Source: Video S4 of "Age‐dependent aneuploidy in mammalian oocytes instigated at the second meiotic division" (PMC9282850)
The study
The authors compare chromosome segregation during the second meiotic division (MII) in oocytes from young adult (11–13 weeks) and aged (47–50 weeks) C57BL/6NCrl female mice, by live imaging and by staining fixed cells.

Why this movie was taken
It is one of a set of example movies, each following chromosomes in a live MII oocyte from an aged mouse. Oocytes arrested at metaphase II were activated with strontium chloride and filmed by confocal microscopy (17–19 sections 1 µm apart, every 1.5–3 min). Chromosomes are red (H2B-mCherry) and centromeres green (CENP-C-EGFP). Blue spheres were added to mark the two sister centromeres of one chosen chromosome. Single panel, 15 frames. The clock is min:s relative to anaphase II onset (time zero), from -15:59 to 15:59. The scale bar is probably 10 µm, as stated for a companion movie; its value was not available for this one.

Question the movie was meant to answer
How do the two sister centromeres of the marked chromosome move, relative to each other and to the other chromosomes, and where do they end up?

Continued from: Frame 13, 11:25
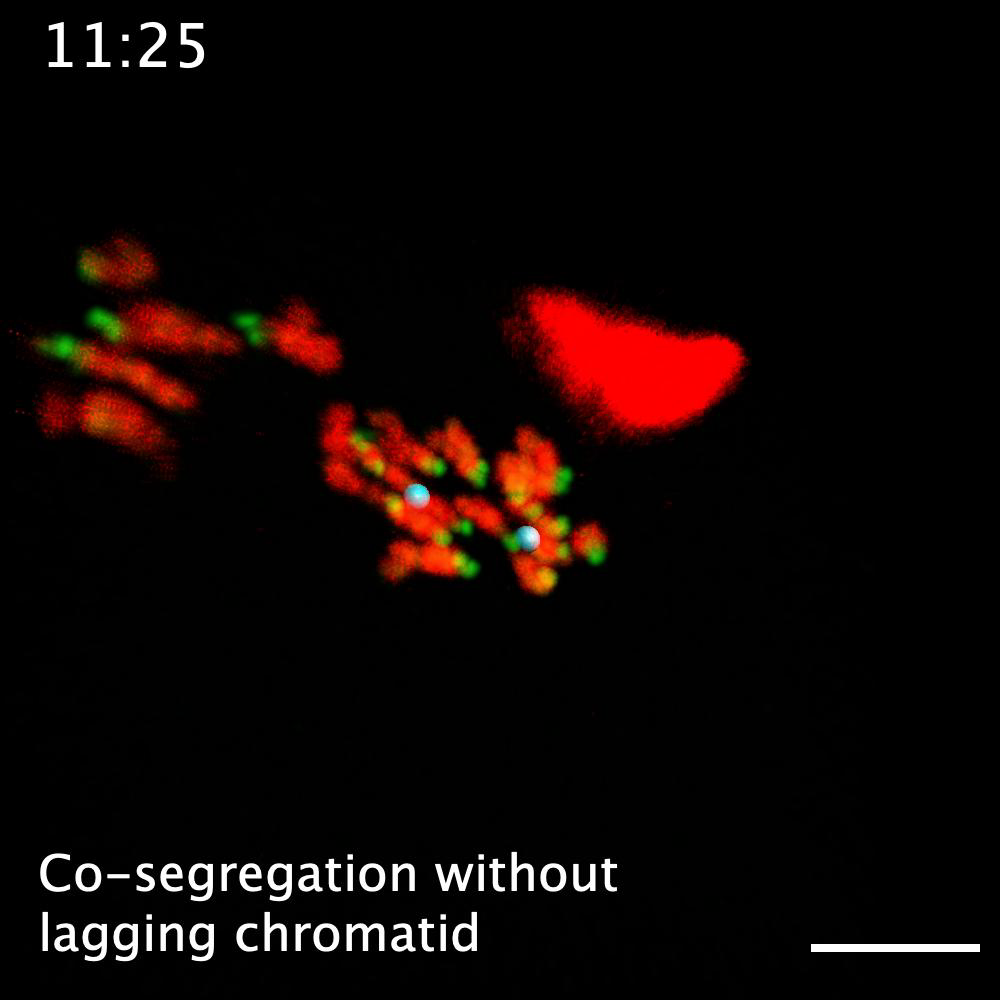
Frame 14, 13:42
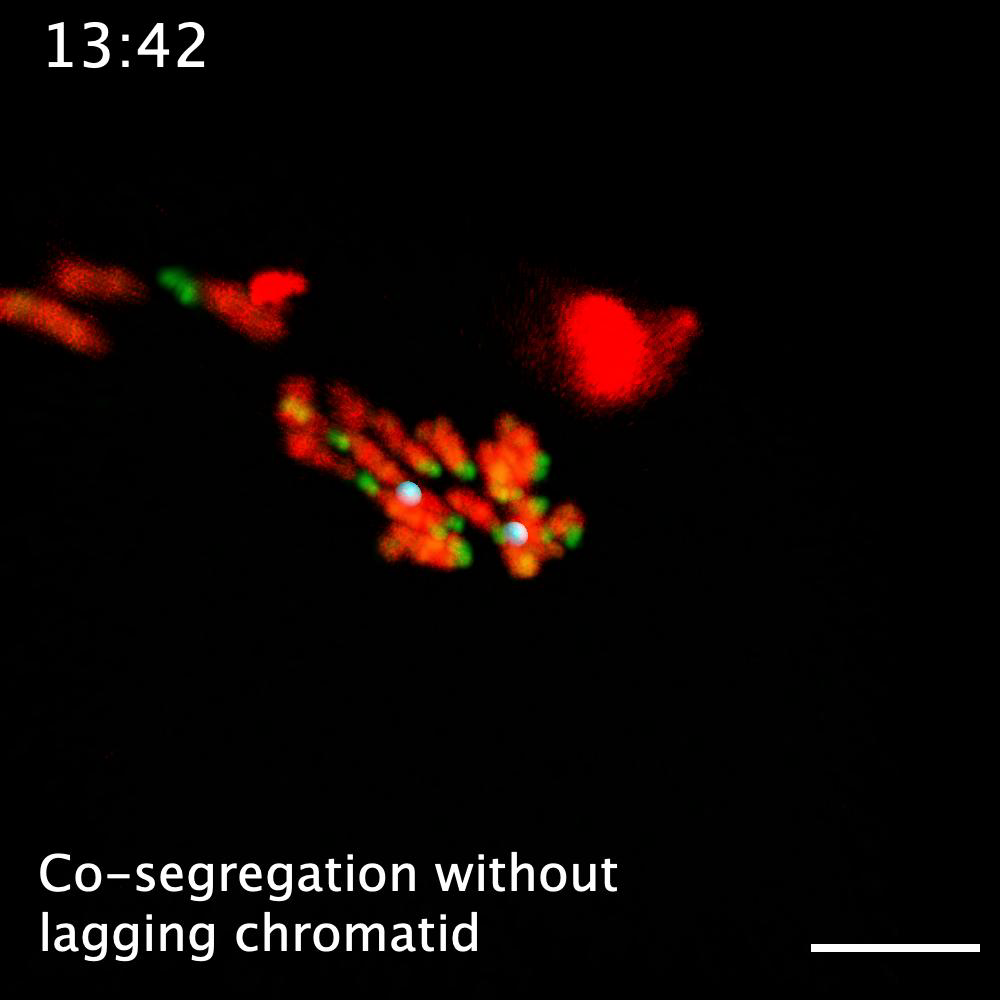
The egg is in late anaphase II, with its two chromatid sets still moving apart and the marked sisters both in the near set. The far set's rearmost chromatid, kinetochore leading, moved nearly 5 µm away if the bar is 10 µm, while the marked sisters shifted less than 1 µm the same way. Spindle elongation probably continues, and drift or rotation could contribute. Mouse eggs rotate the spindle during anaphase II (PMC8448345), which could also carry far-set chromatids out of the imaged depth. Others have simply reached the edge of the field.

The sisters' separation changed only from 7.0 to about 6.7 µm, within marker-placement error, so they are riding with their neighbours. An unmarked chromatid is instead dropping behind: the near set's rearmost CENP-C signal, if it is the same one, went from about 4.6 to 8.4 µm behind the nearer marked sister. Weaker poleward pull could cause this, as could tilt of the disc. The intensely H2B-mCherry-bright fragment now beside the far chromatid, with no CENP-C, is probably polar body chromatin rather than a lagging chromatid.

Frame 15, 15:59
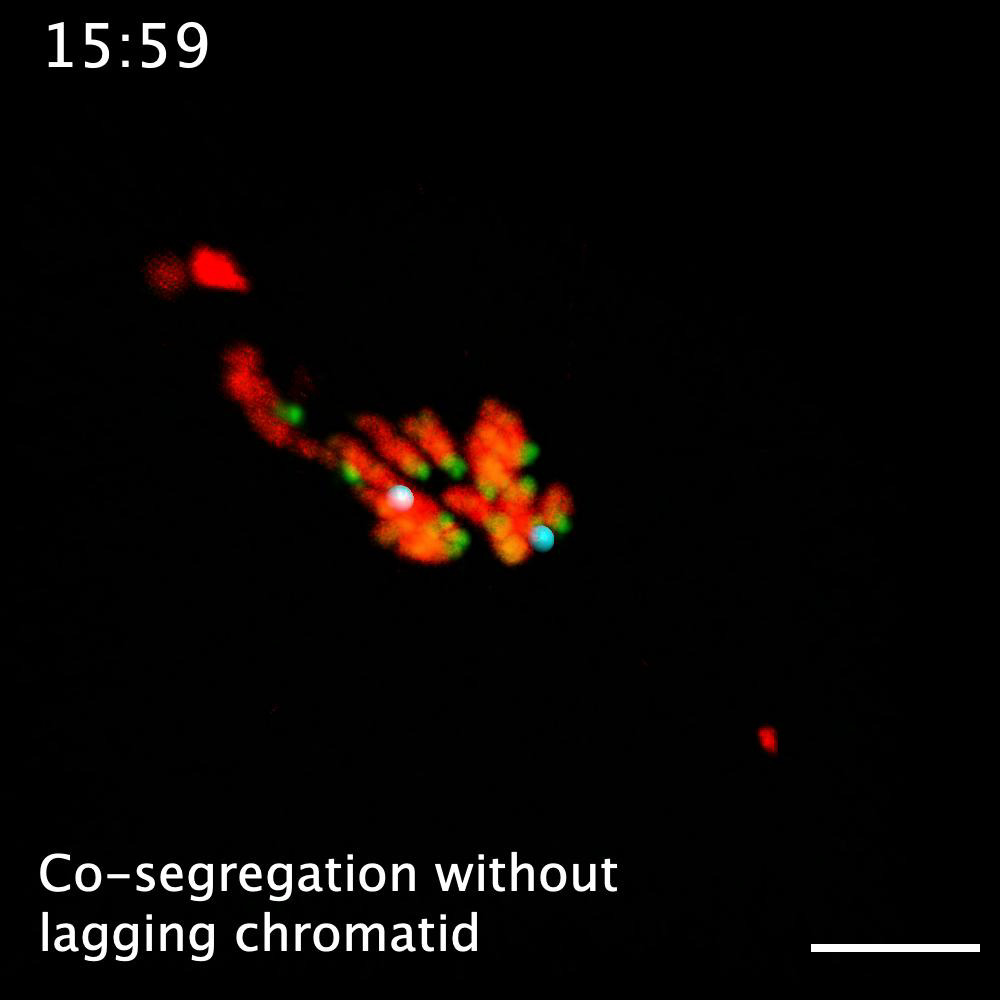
The egg ends the recording in late anaphase II with both marked sisters in the same chromatid set. If they stay there, one product will inherit two copies and the other none, a meiosis II error. The far set has almost entirely left view. The bright fragment lacking CENP-C moved about 3.5 µm the same way, and the presumed polar body chromatin has vanished, so egg rotation or drift probably adds to spindle elongation.

The spheres are now about 8.7 µm apart, up from 6.7 if the bar is 10 µm, but the sisters probably did not part further. One sphere moved with its neighbours; the other advanced more than 2 µm past them in one interval, while the unmarked chromatids around it kept their arrangement, and CENP-C signal remains near where it should have been carried. Sphere placement explains that better than a poleward pull. Neither trails.

The unmarked chromatin at the set's rear now reaches 3 µm further back, joined to the set by a thin strand. The CENP-C signal beside it stays about 8 µm behind the nearer marked sister, so a chromatid may be lagging there, through weak or two-pole attachment, or tilt may simply expose it. Cytokinesis is not visible, so whether the egg or second polar body gains the extra chromatid remains unknown.

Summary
Two sister chromatids normally leave metaphase II for opposite poles: their kinetochores hold microtubules from opposite sides, and separase cuts the cohesin joining them. This aged-mouse egg stayed in metaphase II from -15:59 to about -02:17, its chromosomes in a rosette and the marked sister centromeres touching or overlapping, about 1 µm apart at most until -02:17 (1.3 µm; all distances assume a 10 µm bar).

At anaphase onset the marked sisters parted to 2.8 µm, so their cohesion was probably cut. By 06:51 two chromatid sets were resolving, with CENP-C leading and arms trailing, as expected from pulling at kinetochores. The marked sisters, 5.3 µm apart, already looked like members of one set. By 11:25 the sets were fully separated and both sisters lay in the same one. The other set moved out of view by 15:59, probably through spindle elongation plus egg rotation or drift. Both kinetochores were probably pulled mainly toward one pole, but microtubules were unlabelled.

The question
The marked sisters separate from each other but go to the same pole. They stay together within the plate until just before anaphase (-15:59 to -02:17), part at time zero, and are about 5.7 µm apart by 09:08. From then on they most likely keep their spacing and travel with their unmarked neighbours, and neither trails between the sets. The spheres read 7.0 µm at 11:25 and 8.7 µm at 15:59, but these jumps probably come from one sphere being placed on other CENP-C signals. The frame at 11:25 shows the shared destination best, and 13:42 and 15:59 confirm it.

The movie answers the destination clearly, accepting the authors' tracking of which centromeres are sisters; the late sphere shifts stay within the near set. It answers relative movement only partly, because tilt, depth and sphere placement distort distances. It does not show why they co-segregated, or whether egg or polar body receives both.

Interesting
1. The marked sisters part by 5 to 6 µm while joining one set. This could mean that cohesin loss and pole choice are separate steps, with each sister on its own fibre to one pole. Unmarked neighbours across the same gap spread similarly, so disc tilt or spreading explains part of it. Confidence is moderate; 3D tracking of all centromeres, with cold-stable microtubule staining, would test it.

2. The marked pair repeatedly swivels before anaphase, overlapping at -11:25 and -06:51. Unstable or same-pole attachment could cause this, but so could ordinary wobble or spindle tilt. In young mouse eggs, chromosomes that later lag lie at a larger angle to the spindle axis (17° against 6°; PMC6680117), so orientation is worth measuring. Confidence is low; 3D angles, compared with pairs that segregate correctly, would help.

3. From 13:42 an unmarked CENP-C signal sits about 8 µm behind the nearer marked sister, and at 15:59 chromatin beside it stretches back from the near set on a thin strand. A chromatid there may have a weak or two-pole attachment, or simply be exposed by tilt. Confidence is low; longer imaging with labelled microtubules would show whether it rejoins its set.

